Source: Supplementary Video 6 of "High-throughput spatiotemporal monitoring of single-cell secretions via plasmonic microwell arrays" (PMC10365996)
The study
The authors put single cells in microwells on a gold film pierced with nanoholes. Molecules binding to the gold change how much light passes through it, so a camera can follow release from each cell without labels.

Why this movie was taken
It is one of a few example maps of single, untreated mouse hybridoma cells (anti-CD45.1, an IgG-producing line) on a surface coated with protein A/G, which captures IgG. This is a computed map, not a direct picture of the cell. Colour gives the change in transmitted light since the first image, background-corrected (scale 0, dark blue, to 3000, dark red), read as IgG bound to the surface. Positions the cell has occupied are masked out of the map. The dotted circle is not explained; it may mark the well border or the analysed region. Single panel; images every 10 min, clock printed in minutes. No scale bar; wells are 200 µm wide in the standard design.

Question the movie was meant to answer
Does signal from bound IgG appear around this cell, and if so where, and how do its strength and extent change over time?

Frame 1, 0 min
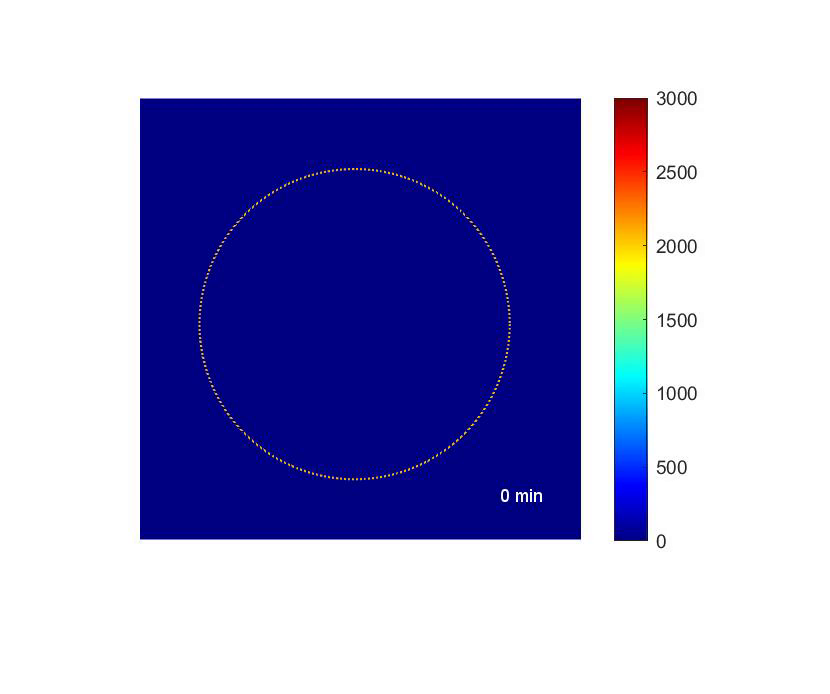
A single hybridoma cell, a fusion of an antibody-making B cell with a myeloma cell, sits alone in a microwell and should be making anti-CD45.1 IgG. In such cells, heavy and light chains are known to be assembled in the endoplasmic reticulum, glycosylated through the Golgi and released continuously by vesicles fusing with the plasma membrane, with no stimulus needed. Released IgG diffuses through the medium, and protein A/G on the gold floor grips its Fc region. Because capture competes with diffusion, a secreting cell should leave a deposit that is densest nearby and thins with distance; bound IgG should accumulate as long as release continues and free sites remain. The experiment asks whether this untreated cell secretes, how fast, and whether evenly or to one side.

The map is at zero everywhere, inside and outside the dotted circle, because every later image is measured against this one. The zero therefore says nothing about whether the cell is already secreting: any IgG bound before the clock started is subtracted. Nor does the map reveal the cell's position, since it shows surface binding rather than the cell body. Only IgG captured from now on can raise the signal.

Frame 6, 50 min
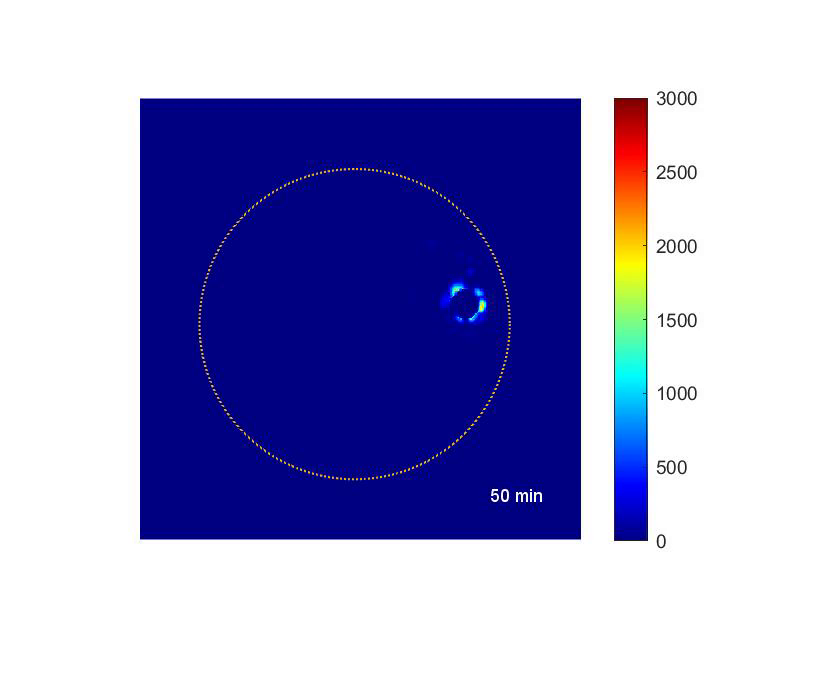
The hybridoma cell is probably secreting IgG without any stimulus, and protein A/G seems to catch much of it right at the cell's edge. Bound IgG first shows clearly by 20 min as two patches on opposite flanks, the stronger facing the nearby dotted circle. By 50 min these have strengthened, the stronger to nearly 2,000, and new patches join them into a broken ring around a dark centre, where the cell's own footprint is masked. Repeated signal at the same sites fits continuing release and retention of IgG, although growth is uneven: the ring dims slightly at 40 min and then more than doubles by 50.

The signal falls steeply within about a cell width and most of the well stays near zero, so capture probably outpaces spread along the floor; IgG lost into the medium above would go unseen. The patchiness could mean vesicles fuse preferentially at certain flanks, but uneven cell-floor contact or uneven coating could do the same. The companion optical movie of this cell shows it staying in place, so large movement is excluded, but light from the cell's own edge could still add to this rim.

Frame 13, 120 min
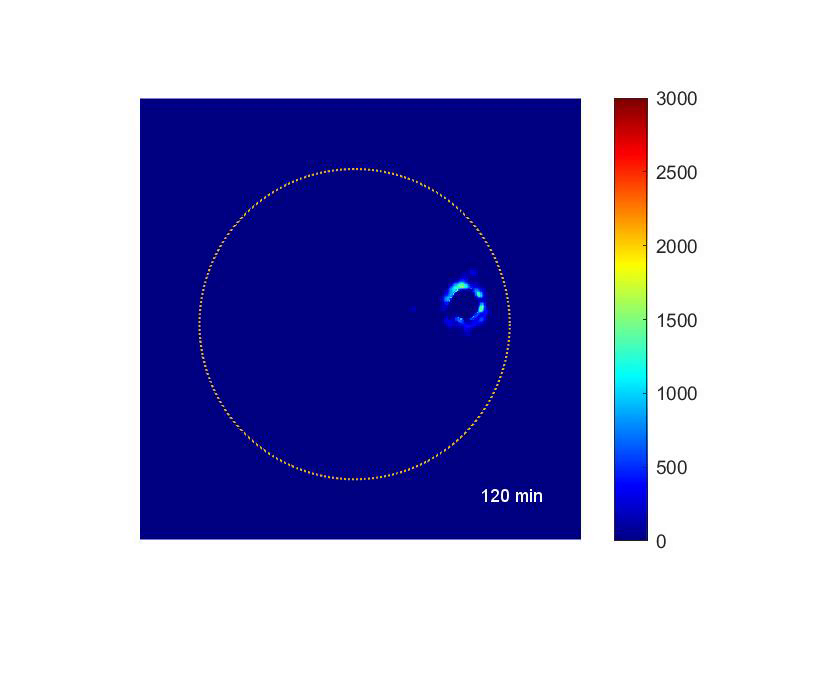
The hybridoma cell probably keeps secreting, since bound IgG covers more of its surroundings than at 50 min, but the deposit no longer grows steadily. The separate patches join into a more continuous ring, with a faint outer fringe on the flank where signal was weakest. The strongest binding has moved to the flank facing the well interior, where an arc thickened to roughly 1,600 by 100 min and then eased slightly. Signal still dies away within about a cell width.

The patch facing the dotted circle fell from nearly 2,000 to about 1,100 by 70 min and has only partly recovered, while the rest of the ring held roughly steady at that time. A different loss follows: from 100 to 120 min most of the ring weakens together and gives up about a quarter of its signal. My earlier reading of accumulation at fixed sites was therefore too simple. Saturated protein A/G would give a plateau, not a loss. IgG might be dissociating, but background correction explains a shared dip more simply, and a change in the cell's own edge could explain the local one, although the companion optical movie shows no clear shift of the cell. The change of dominant flank therefore does not prove that secretion has changed direction.

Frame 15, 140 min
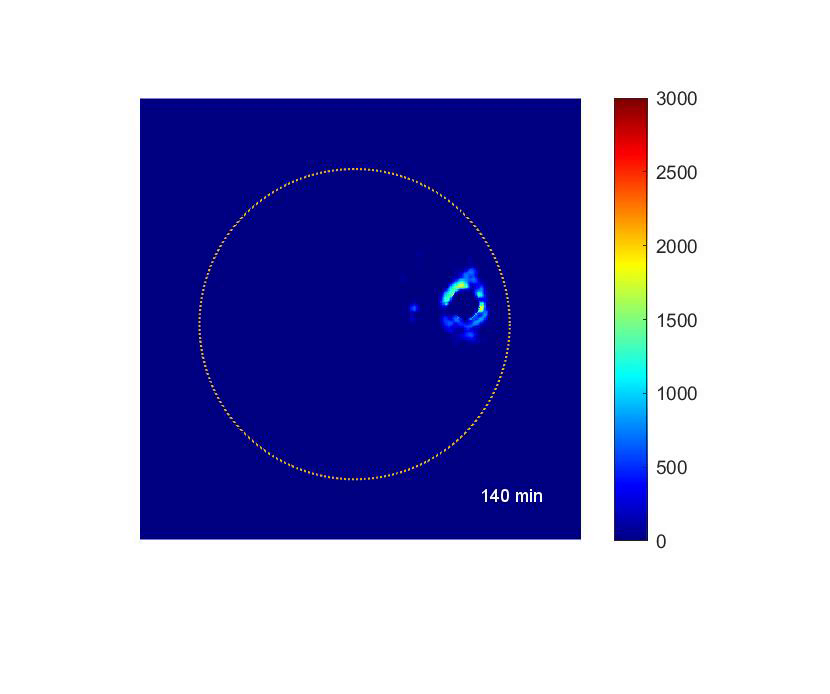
The hybridoma cell appears to be still releasing IgG, but most of the gain here is a recovery shared by the whole map. Between 120 and 130 min the signal nearly doubles, rising on most sides of the cell. The interior-facing arc rises from about 1,500 to 1,800 or more, mostly by 130 min, and the patch facing the dotted circle returns to nearly 1,900 at its old site by 140. So quick a return weakens dissociation as the reason for the earlier dip and favours background correction. Signal also ends about half as high again as at its 100-min peak, which fits continued capture.

Fainter deposits now extend beyond the ring on two opposite sides, one lobe growing mainly in the last 10 minutes. In maps of an IgM-secreting hybridoma, capture moved outward as nearby sites filled [PMC12021086]; the same may be starting here, although the uneven spread suggests local differences in release or coating. A separate spot, roughly a cell width into the well, strengthens to about 600 where a fainter one had appeared at 90 min. Smooth diffusion would not leave an isolated spot; a patch of more active coating, or a particle or cell fragment settled there, could.

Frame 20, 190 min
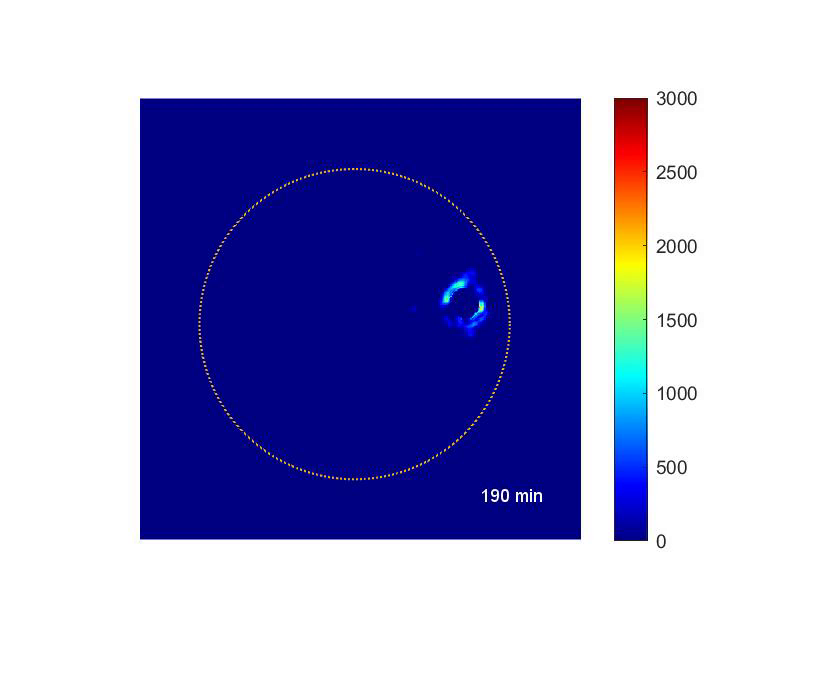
The hybridoma cell's bound IgG keeps its spatial pattern, but its signal swings too much to show whether secretion is speeding up or slowing. The interior-facing arc climbs to roughly 2,200 by 150 min, drops at 160, peaks near 2,500 at 170, then falls to about 1,400 by 190. Most of the ring brightens and dims with it, and the patch facing the dotted circle ends near 1,700.

IgG is unlikely to leave and refill the same protein A/G sites within 10 minutes, so the swings probably reflect background correction. The companion optical movie shows the cell staying in place and the picture keeping its sharpness, which makes cell movement or focus less likely. Some lasting deposit is still likely, because the same two flanks stay strongest.

The outer lobes also shrink by 190 min, so spread past filled sites remains unproven. The isolated spot disappears at 160 min, partly returns at the same place at the 170-min peak, and fades again with the ring. Such shared dimming says little about whether anything left the spot, and a particle drifting off is not needed to explain it.

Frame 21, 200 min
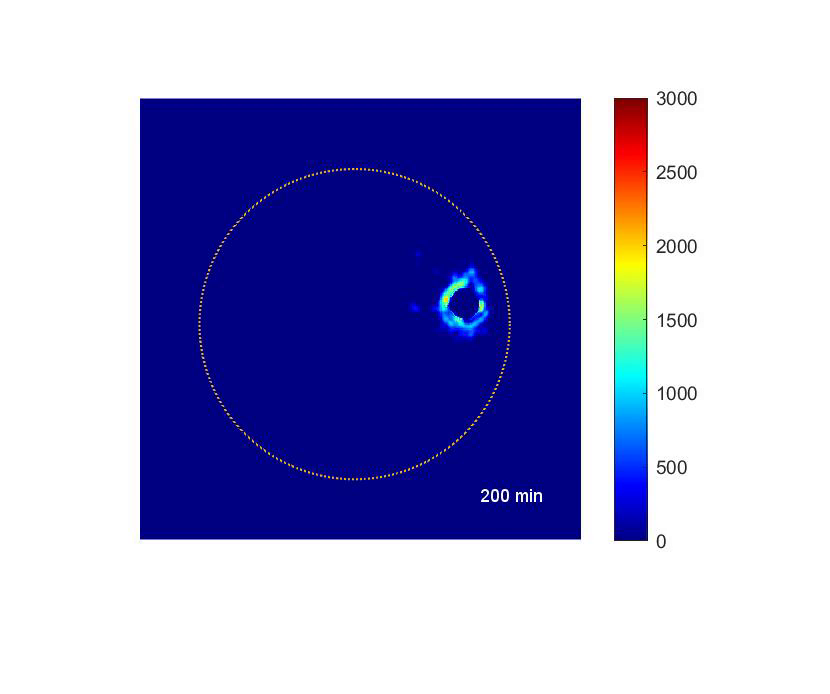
The hybridoma cell's bound IgG again forms an almost closed ring, which suggests that much of the deposit missing at 190 min was still there. The interior-facing arc rises from about 1,400 to 2,100, and the weak flank beside it, along the ring's lower edge, fills in from a few hundred to roughly 1,000. The outer lobes also return, close to the ring. Summed over the ring, the signal more than doubles in this single step.

A secretion burst could add IgG this fast, but the spot about a cell width into the well and a second faint one farther out strengthen in the same 10 minutes. Such a shared rise fits recovery from a background dip better. The recovery is not equal everywhere, because the patch facing the dotted circle stays near its peak of about 1,700; that flank may be governed partly by the cell's own edge.

The isolated spot returns exactly where it was before, so something fixed there, perhaps IgG on an active patch of coating or a settled particle, is likely.

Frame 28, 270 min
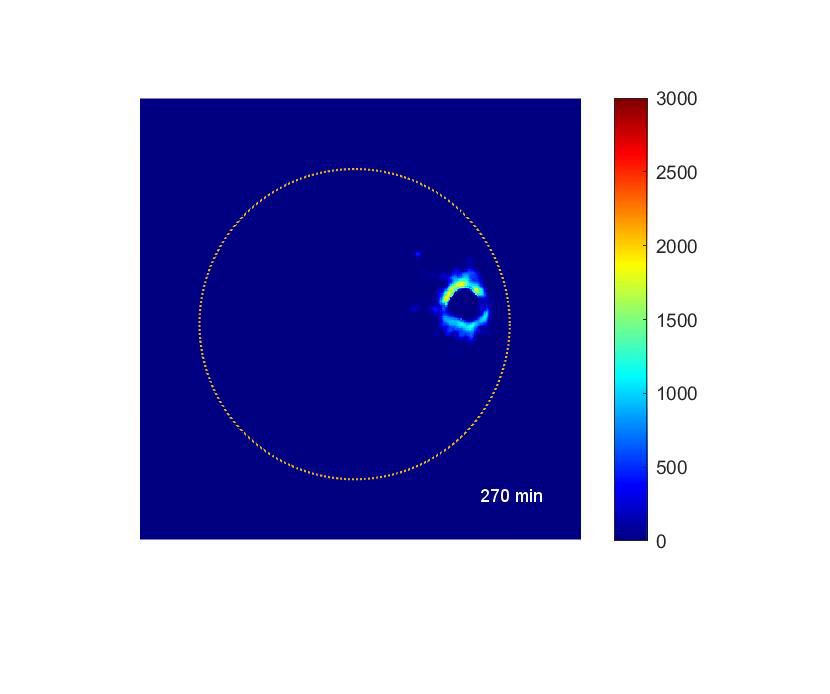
The hybridoma cell has probably changed internally or slightly in shape, because signal read as bound IgG drops from one flank too abruptly for release from protein A/G. The patch facing the dotted circle rises above 2,400 by 220–230 min, falls to about 1,350 at 240 and 700 at 250, and is nearly gone at 270. In the companion optical movie of this cell, its interior turns brighter at about 230–260 min and its outline enlarges slightly, while it stays single and in place. Work with a related device found that a live cell itself can change transmitted light more than its secretion does [PMC12021086], so the cell's edge probably supplied much of this patch's signal. A gap also opens low in the interior-facing arc at 270 min; its cause is unclear.

Bound IgG persists elsewhere: the rest of the interior arc stays near 1,900, the adjoining flank thickens with a patch near 1,700, and the opposite rim holds about 1,000.

The halo has not clearly widened since 200 min, so continuing secretion is likely but not demonstrated here; slower release, filled nearby sites or IgG lost upward would look alike.

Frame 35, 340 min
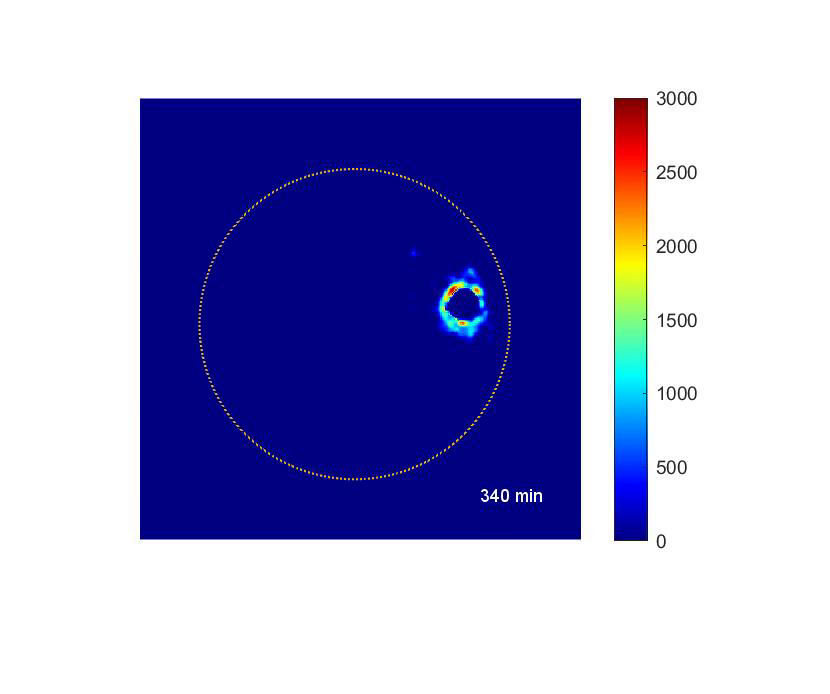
The hybridoma cell stays single and in place in its companion optical movie, and its bound IgG again nearly encircles it. The gap low in the interior-facing arc closes by 280 min, and signal near 1,200 partly returns on the circle-facing flank by 340. Changes at the cell's edge could hide and reveal signal there. Nothing supports elongation before division.

The largest event is a brief one: after the ring dims at 290–300 min, signal across most of the map rises by about four-fifths at 310 min, then loses a third by 320. A burst of IgG should have stayed bound, so a background swing is likelier.

IgG secretion probably continues beneath these swings. The interior arc ends near 2,700, slightly above its 170-min peak, and the patch on the adjoining flank grows from about 1,700 to 2,400. A focus on the opposite rim, clear by 310–320 min, also reaches about 2,500, mostly in the last 10 minutes. Local release could feed these sites, but cell-edge contact could too. The halo still does not widen clearly.

The isolated spot level with the cell has largely faded, while the second, farther one persists where it first appeared. These are two separate fixed sites, which gives no support to a mobile particle.

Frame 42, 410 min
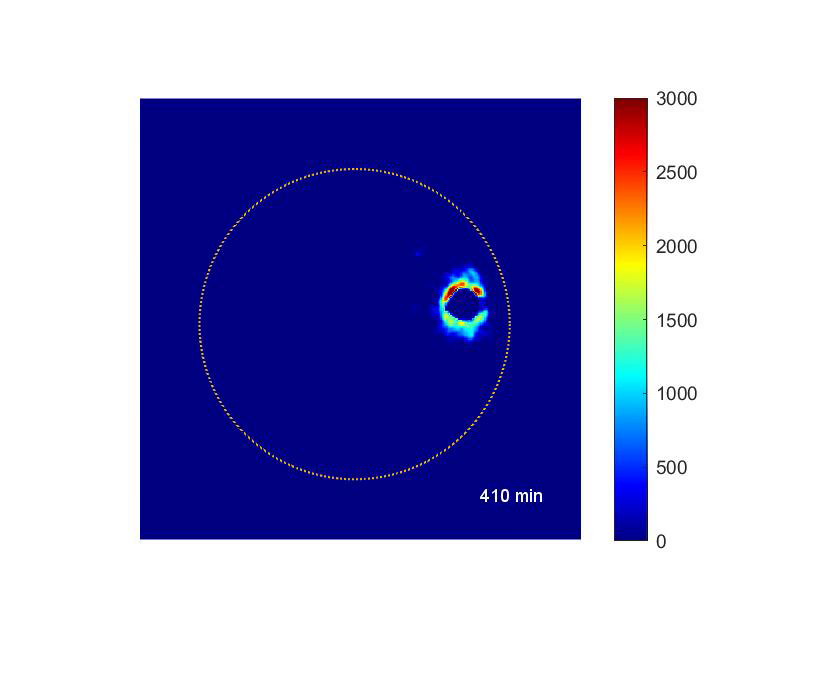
The hybridoma cell is probably still secreting IgG, because its deposit gains strength over most of the ring and largely keeps the gain, despite a brief dip at 370 min. The interior-facing arc lengthens around the cell and rises from about 2,700 to nearly 3,000, and the patch on the adjoining flank climbs from 2,400 to a similar level. By 380 min the fringes on two opposite sides have also filled in, reaching roughly 700 to 900, though their outer limit hardly moves. Continued capture at free protein A/G sites close to the cell would do this.

The focus on the opposite rim fades by 350–360 min and only partly returns, too fast for IgG release, so cell-edge contact now explains it better than local secretion. The circle-facing flank loses about half of its weak signal between 400 and 410 min. The cell shows no matching shift in its companion optical movie, so a subtle change in its edge, or in the light it passes, is likelier than a move.

The farther isolated spot weakens without changing place, as a fixed patch or settled particle would under a fluctuating background.

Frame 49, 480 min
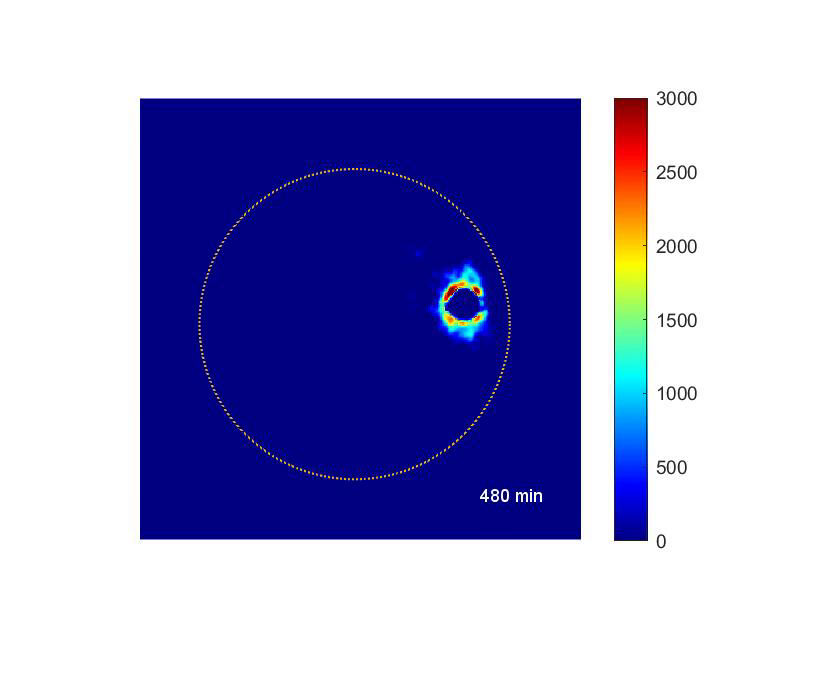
The hybridoma cell is probably still secreting IgG, and the clearest gain is now on the rim opposite the strongest binding. There, bound antibody climbs from about 1,500 to over 2,000 in places, with little change until about 440 min and most of the gain by 480. A stepwise rise along a whole stretch of rim fits capture at protein A/G sites that were still free better than the sudden swings seen before, although cell-edge contact could add to it.

The interior-facing arc and the adjoining patch stay near 3,000, the top of the scale, so the map cannot show whether their sites are full or still loading. The fringe beyond them broadens and reaches slightly further out, as it would if some IgG passed filled sites before binding.

Signal near 1,000 partly returns on the circle-facing flank by 480 min, although the cell has not visibly moved in its companion optical movie. The farther isolated spot stays in place, and the first one, level with the cell, is faintly visible again at its old site by 440 min. Both behave as fixed sites, not loose particles.

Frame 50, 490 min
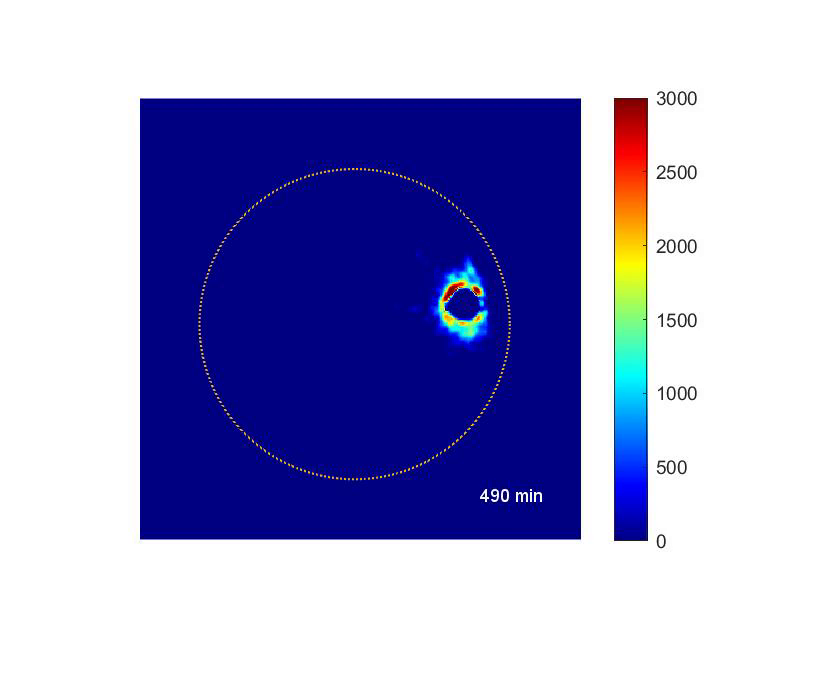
The hybridoma cell's bound IgG stays in the same pattern, with small changes that fit continued secretion but are no larger than earlier swings between images. The strongest stretch of the interior-facing arc, already near the top of the scale, lengthens along the cell edge, as it would if neighbouring protein A/G sites were still loading. Beyond the opposite rim, the fringe broadens and strengthens while the rim itself holds or dips slightly. IgG passing filled sites could do this, but a single 10-minute step, coming after a slight dip at 480 min, cannot establish it.

The fringe on the other side shifts: its circle-facing half loses strength while its interior-facing half gains and the tip reaches a little farther out. The halo is therefore not simply spreading evenly. Captured IgG should not leave that quickly, so background correction or a change at the cell edge is likelier for the loss. The farther isolated spot fades while the first one, level with the cell, strengthens at its original place. Both have kept their positions, so drifting debris is unlikely, although what sits there cannot be identified.

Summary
Hybridoma cells like this one are known to make IgG in the endoplasmic reticulum, pass it through the Golgi and release it continuously without a stimulus. Here protein A/G on the floor should capture that IgG, and most signal stays close to the cell. Two flank patches appear by 20 min and grow into a broken ring by 50 min, then a more continuous one by 120 min. Summed over the ring, the signal rises roughly in proportion to time, but with large swings: shared dips at 120, 160, 190 and 290–300 min and a one-image surge at 310 min are too fast for IgG release and rebinding. Background correction probably contributes most, because two fixed spots away from the cell tend to brighten and dim with the ring. The circle-facing flank loses signal at 70, 240–270 and 410 min and partly regains it later. From about 350 min the gains last longer: the interior-facing arc and adjoining patch near 3,000 by 410 min, and the opposite rim passes 2,000 by 480 min. At 490 min the ring is strong, with a modest fringe, and most of the well is near zero. The companion optical movie shows a single cell that stays in place throughout, without dividing. Continuing secretion is the likeliest overall explanation.

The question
The movie answers this partly. Signal clearly appears around the cell, and it is strongest on the interior-facing arc and the patch beside it. Peaks rise from just under 2,000 at 140 min to about 2,100 at 200 min and about 3,000 at 410 and 490 min, where the scale can hide further gain. From 140 to 490 min the summed signal nearly triples and the covered area roughly doubles, yet the fringes still reach only about a cell width. Secretion rate cannot be read from single steps. Nor does the map alone prove that all the signal is IgG, because the cell's own edge could contribute. The same paper's map of a non-secreting mother cell helps: over 220 min it shows only small, brief spots and no ring, so a resting cell edge does not by itself build such a deposit.

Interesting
First, the interior-facing arc and adjoining patch dominate the later deposit. This could mean polarised release, or uneven contact or coating. In a related IgM-secreting hybridoma, early secretion pointed to the Golgi side and soon became symmetric [PMC12021086]; here the asymmetry lasts. However, two other hybridoma maps from this paper are also strongest on roughly the same side of the image, although one of those cells sits near the well centre, so a directional optical effect is possible. Confidence in the asymmetry is high, in polarised release low. Imaging the Golgi beside the map, rotating the chip, then removing the cell and staining bound IgG, would help separate these.

Second, the deposit strengthens more than it widens. Fast capture could explain this, as could release into the narrow space beneath the cell or signal from the cell edge itself. Another hybridoma map from this paper shows a wider, more even halo, so lower output from this cell is also possible. Confidence in the confinement is high, in its cause moderate to low. Varying protein A/G density and blocking secretion with brefeldin A would test it.

Third, the circle-facing flank repeatedly loses and regains signal while neighbouring stretches persist. Its largest loss, at 240–270 min, comes as the cell's interior brightens and its outline enlarges slightly in the companion movie, so light altered by the cell itself may explain it better than a moving cell or lost IgG. Confidence in the changes is high, in their cause moderate. Interference reflection microscopy of cell-floor contact, taken with the map and unmasked images, would test it.

